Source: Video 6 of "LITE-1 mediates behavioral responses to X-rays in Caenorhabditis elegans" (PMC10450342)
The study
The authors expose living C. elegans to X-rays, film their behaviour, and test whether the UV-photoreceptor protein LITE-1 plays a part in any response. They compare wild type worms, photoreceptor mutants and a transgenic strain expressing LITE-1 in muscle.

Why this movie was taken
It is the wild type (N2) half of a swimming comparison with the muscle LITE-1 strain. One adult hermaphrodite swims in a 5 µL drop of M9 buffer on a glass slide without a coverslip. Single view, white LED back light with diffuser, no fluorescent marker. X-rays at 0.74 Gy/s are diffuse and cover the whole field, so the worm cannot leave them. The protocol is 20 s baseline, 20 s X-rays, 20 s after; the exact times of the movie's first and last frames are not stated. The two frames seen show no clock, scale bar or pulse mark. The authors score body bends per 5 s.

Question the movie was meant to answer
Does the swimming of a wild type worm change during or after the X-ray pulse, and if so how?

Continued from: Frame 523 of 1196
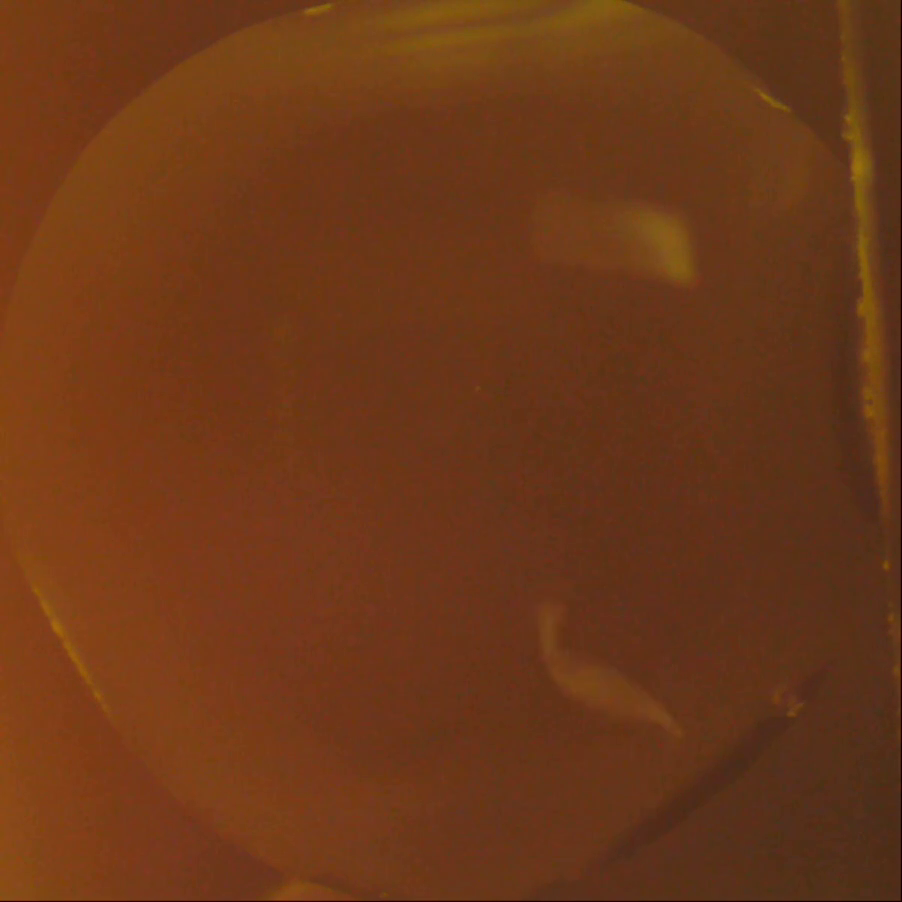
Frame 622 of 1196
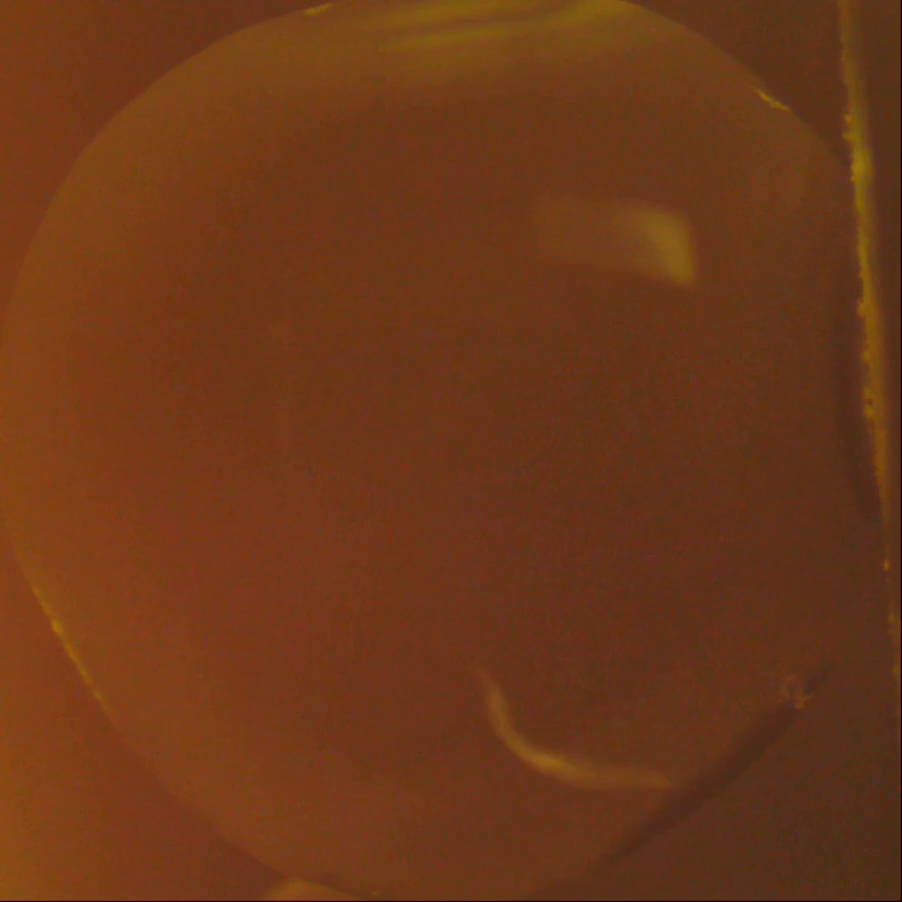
The worm keeps swimming vigorously to about 22 s after the pulse, just past the nominal 20 s follow-up, with no sign of delayed weakness or cramp. Its inward turn was short-lived: it crosses part of the drop with the head leading, covers a little over one body length in 5 s at about 2.1 bend cycles per second, then hooks the head sharply at the rim. Over about 1 to 2 s the head swings round to point back the way it came, and the worm runs along the rim for about 0.9 body length in 2.5 s. The reversal of travel is therefore a head-led turn, not backward swimming; the bends run from head to tail during the crossing.

At the end of that run the head coils into a tight loop, held for about half a second (frames 601 to 605), and the body opens into a shallow arc facing inward. This coil closes to the same body side as the post-pulse coils before it. In other work such deep coils are mostly ventral (PMC5030097), so this side is probably ventral. Rim contact may have triggered it, and similar loops occurred at baseline, so X-rays are not needed to explain it. Half-bends number about 16 to 20 per 5 s in this stretch, as in baseline.

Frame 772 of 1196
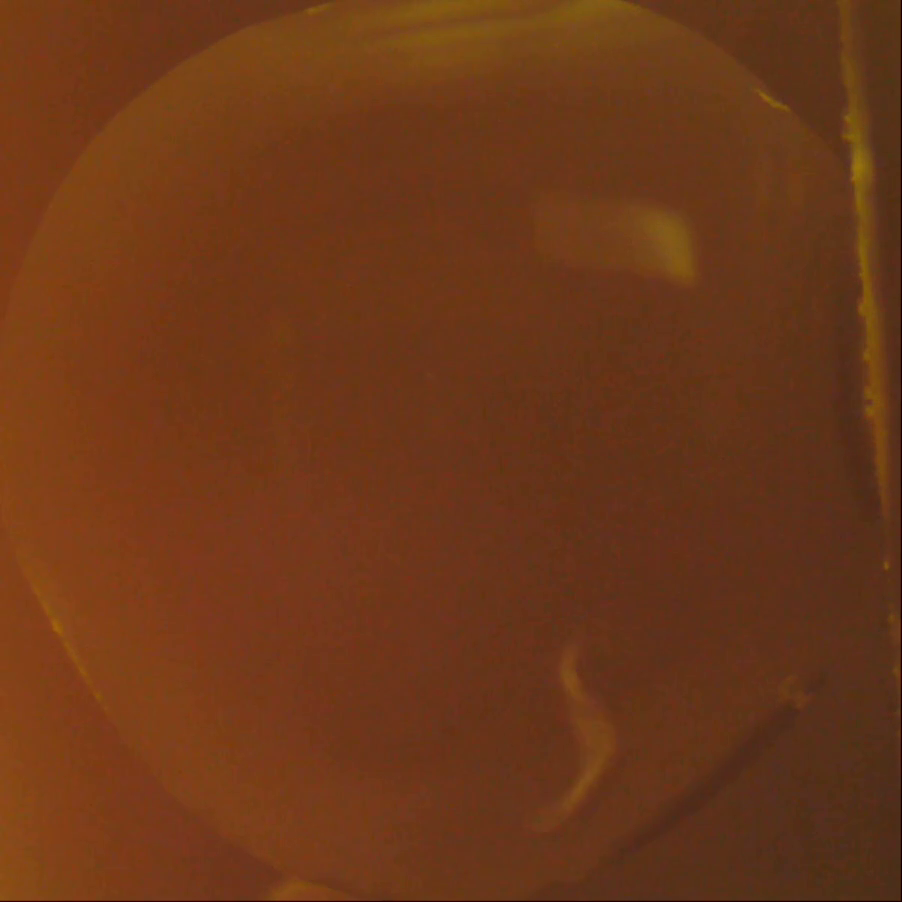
The worm shuttles along the rim and returns roughly to where it began, still making large bends about 22 to 37 s after the pulse. It covers a little over one body length in 5 s, the blunt head leading and the bends passing from head to tail at about two cycles per second. It then makes almost no net headway for another 5 s while the head beats against the rim. During this stall the head swings progressively round, without a tight coil, until the body points back along the rim, and by frame 747 the worm has come back nearly a body length before moving a little further.

The return is therefore a gradual, head-led turn and not backward swimming. Opposing muscles still alternate at 14 to 20 half-bends per 5 s, and the midbody smears into a fan while its ends stay narrow, as strokes at this rate should look, which argues against late weakening. The rhythm is slowest, about 1.5 to 1.7 cycles per second, in the stall and back to about 2.1 by the end. Such run, stall and redirection also occurred before the pulse, so confinement by the rim probably suffices. This lies outside the nominal 20 s follow-up.

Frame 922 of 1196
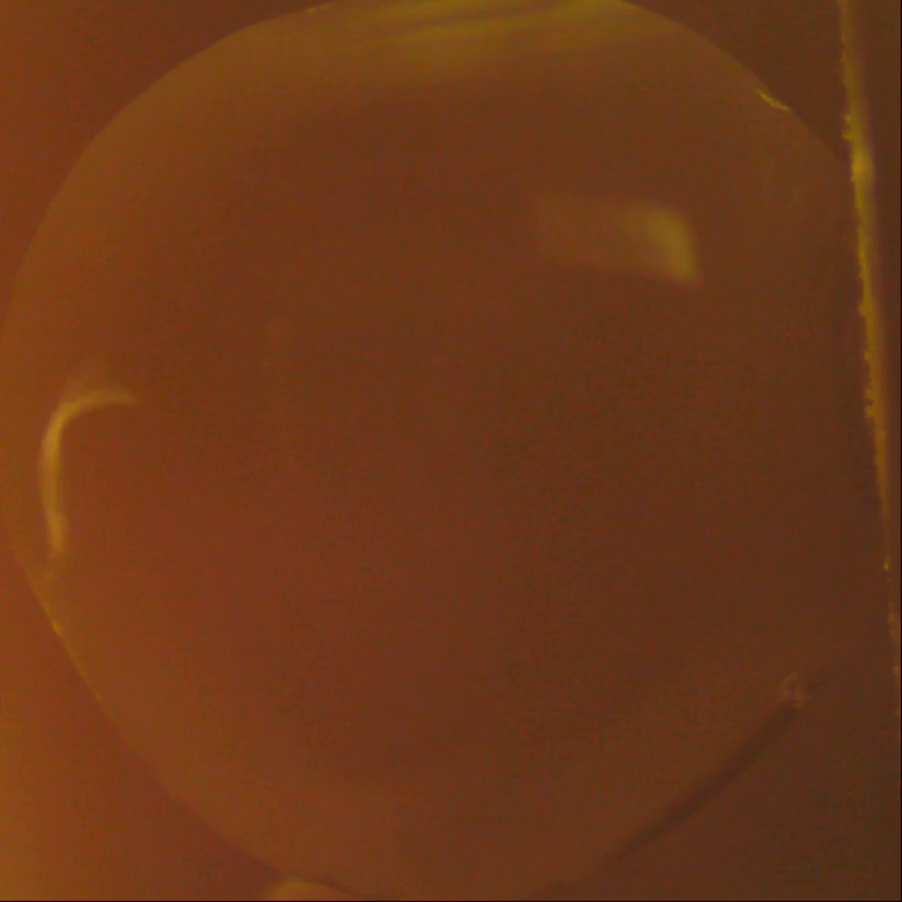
The worm stops shuttling along the rim and crosses the open drop in one sustained run, so its motor circuit still generates effective thrust about 37 to 52 s after the pulse. It leaves the lower rim, curves through a broad turn of about 130° and reaches the far rim after about three and a half body lengths, the blunt head leading and the fine-pointed tail trailing.

Away from the rim the rhythm is very regular: about 2.0 to 2.1 bend cycles per second, with each bend passing from head to tail as a wave about 1.8 to 1.9 body lengths long. Progress more than doubles, from just under half a body length per 2.5 s to more than one, yet bend rate stays the same. The worm therefore does not speed up by beating faster; probably the early strokes are partly spent on turning, and later ones are better balanced and push it straight ahead.

At the far rim the head turns along the edge by roughly 60° and progress stops, a head-led turn with no sign of sustained backing. The rhythm in this crossing matches baseline running, which argues against late weakness.

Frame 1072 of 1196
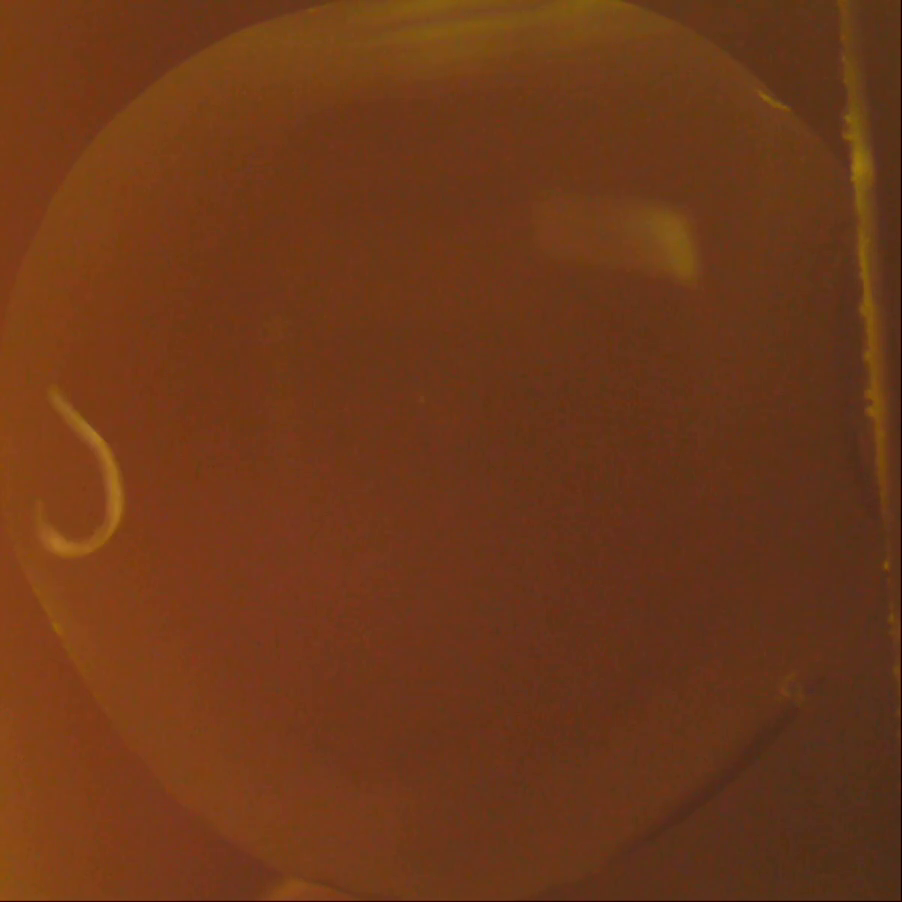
The worm makes a short looping excursion into the drop and comes back to the rim, with little net progress about 52 to 67 s after the pulse. For the first 3 s it beats against the rim without advancing. Its head then coils tightly (about frames 951 to 955), to the side used by the other post-pulse coils, and after a further half second held in a J it swims off the rim. The head goes on turning the same way, so the worm curves round in an arc of about 180° and covers two-thirds of a body length back toward the rim in 2.5 s. The return is therefore a continuous head-led turn, not backing.

Bend rate falls and recovers within the interval. About 12 to 15 half-bends fall in the 5 s that include the coil and the held J, about 19 to 20 in the 5 s of free swimming that follow, at about two cycles per second. At the rim the midbody smears into a fan and the worm finishes with its head deeply hooked. Slowing thus goes with turns and rim contact, as it did before the pulse, and late weakness or an X-ray effect is not needed.

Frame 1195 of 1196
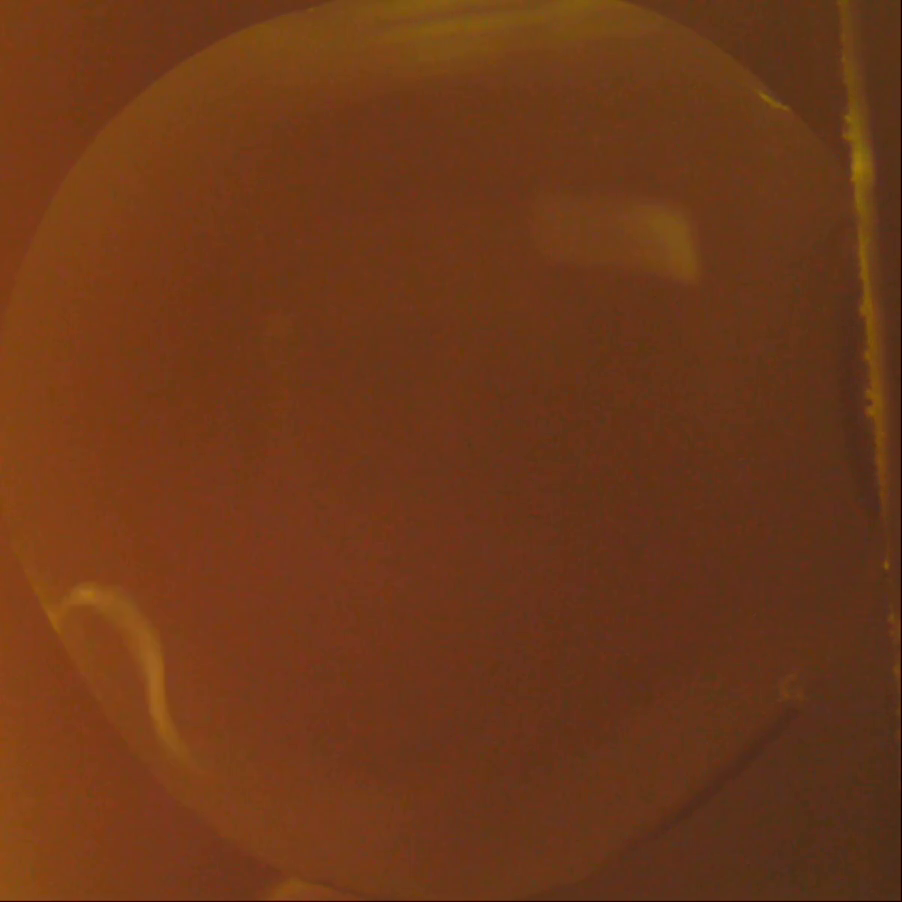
The worm is still swimming when the movie ends, about 79 s after the pulse, so its motor circuit shows no late collapse. It first makes little headway at the rim. It then runs alongside the rim for about one and three-quarter body lengths in 5 s, head leading. The run ends when the head coils into a tight loop (frames 1145 to 1149), again to the side of the earlier post-pulse coils, followed by two more deep head bends to the same side. The body swings through roughly 180° and the worm swims back almost one body length to the rim, so this return is a head-led turn and not backing.

About 13 to 15 half-bends fall in most of these 5 s windows, low because of the rim contact and the coil, while steady strokes near the end still run at about two cycles per second.

Overall, this animal shows no X-ray paralysis, lasting contraction or loss of coordination. Half-bends average about 17 per 5 s in baseline, 18 during the pulse and 15 in the 20 s after it. The lowest stretch straddles the end of the pulse, but it coincides with two held coils, and similar low values recur here without X-rays. In one worm that leaves no clear X-ray effect on bend rate, though a small one cannot be excluded.

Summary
The worm swims by alternating contraction of its dorsal and ventral body wall muscles. In other work, cholinergic motor neurons excite one side while GABAergic neurons relax the other, and stretch feedback helps bends travel along the body. At about 10 frames per second, inferred from the protocol, baseline lasts about 20 s (frames 1–202). In it the worm coils early (frames 15–19), runs about three body lengths along the rim, stalls, and coils again. It uncoils across the start of the pulse. In steady swimming the bends pass from the blunt head to the fine tail about twice a second, as a wave about 1.7 body lengths long.

During the pulse (frames 203 to about 402, about 20–40 s) it keeps that rhythm, travels just over two body lengths to the rim, turns back head first and coils again. It carries a stroke through the pulse's end. For about 79 s afterwards it alternates runs, stalls and head-led turns, including a crossing of about three and a half body lengths between frames 772 and 922. It is still bending at frame 1195.

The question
I saw no paralysis, lasting contraction or loss of coordination during or after the pulse. Half-bends per 5 s were 14–20 in baseline (mean about 17), 15–20 in the pulse (mean about 18) and 11–18 in the 20 s after it (mean about 15), then 12–20 to the end. Steady swimming ran at about 2.0–2.15 cycles per second before, during and after. The lowest stretch (about 11–15 per 5 s, frames 351–450) straddles the end of the pulse, but it includes two held coils and rim contact, and values of 12–15 recur 55–79 s after the pulse. In the companion movie of a worm with LITE-1 in muscle, the body becomes stiff and kinked about 10 s into the same pulse and moves little until after it ends, so the contrast is clear.

Counts come from about five images per second, so a small or brief change remains possible. With one wild type animal and no unirradiated control, this cannot show that X-rays go unsensed: it shows that the swimming muscles of this worm are not paralysed by them.

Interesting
1. The worm coils repeatedly, led by the head, at baseline (frames 15–19, 141–143, 199–203), in the pulse (361–365) and after it (427–433, 499–501, 601–605, 951–955, 1145–1149). All but the one at 141 close to the same body side, and the animal's heading turns the same way by roughly six full rotations over the movie. Deep coils are mostly ventral in crawling worms (PMC5030097), so these are probably ventral omega-like turns. I am confident of the shared side, not of its identity. Imaging the vulva at higher magnification would tell.

2. The worm changes speed without changing rhythm. In the open-drop crossing, progress more than doubles while bend rate stays near two per second. Better balanced strokes are my guess. Measuring left-right bend asymmetry against thrust would test it.

3. Most changes of travel are head-led turns, with only one probable brief backward bout (about frames 483–497), followed by a coil at the rim. Rim contact may trigger this through touch neurons, or the liquid boundary may simply deflect the worm. Comparing drop sizes, and touch-defective *mec-4* mutants with wild type, would separate these.

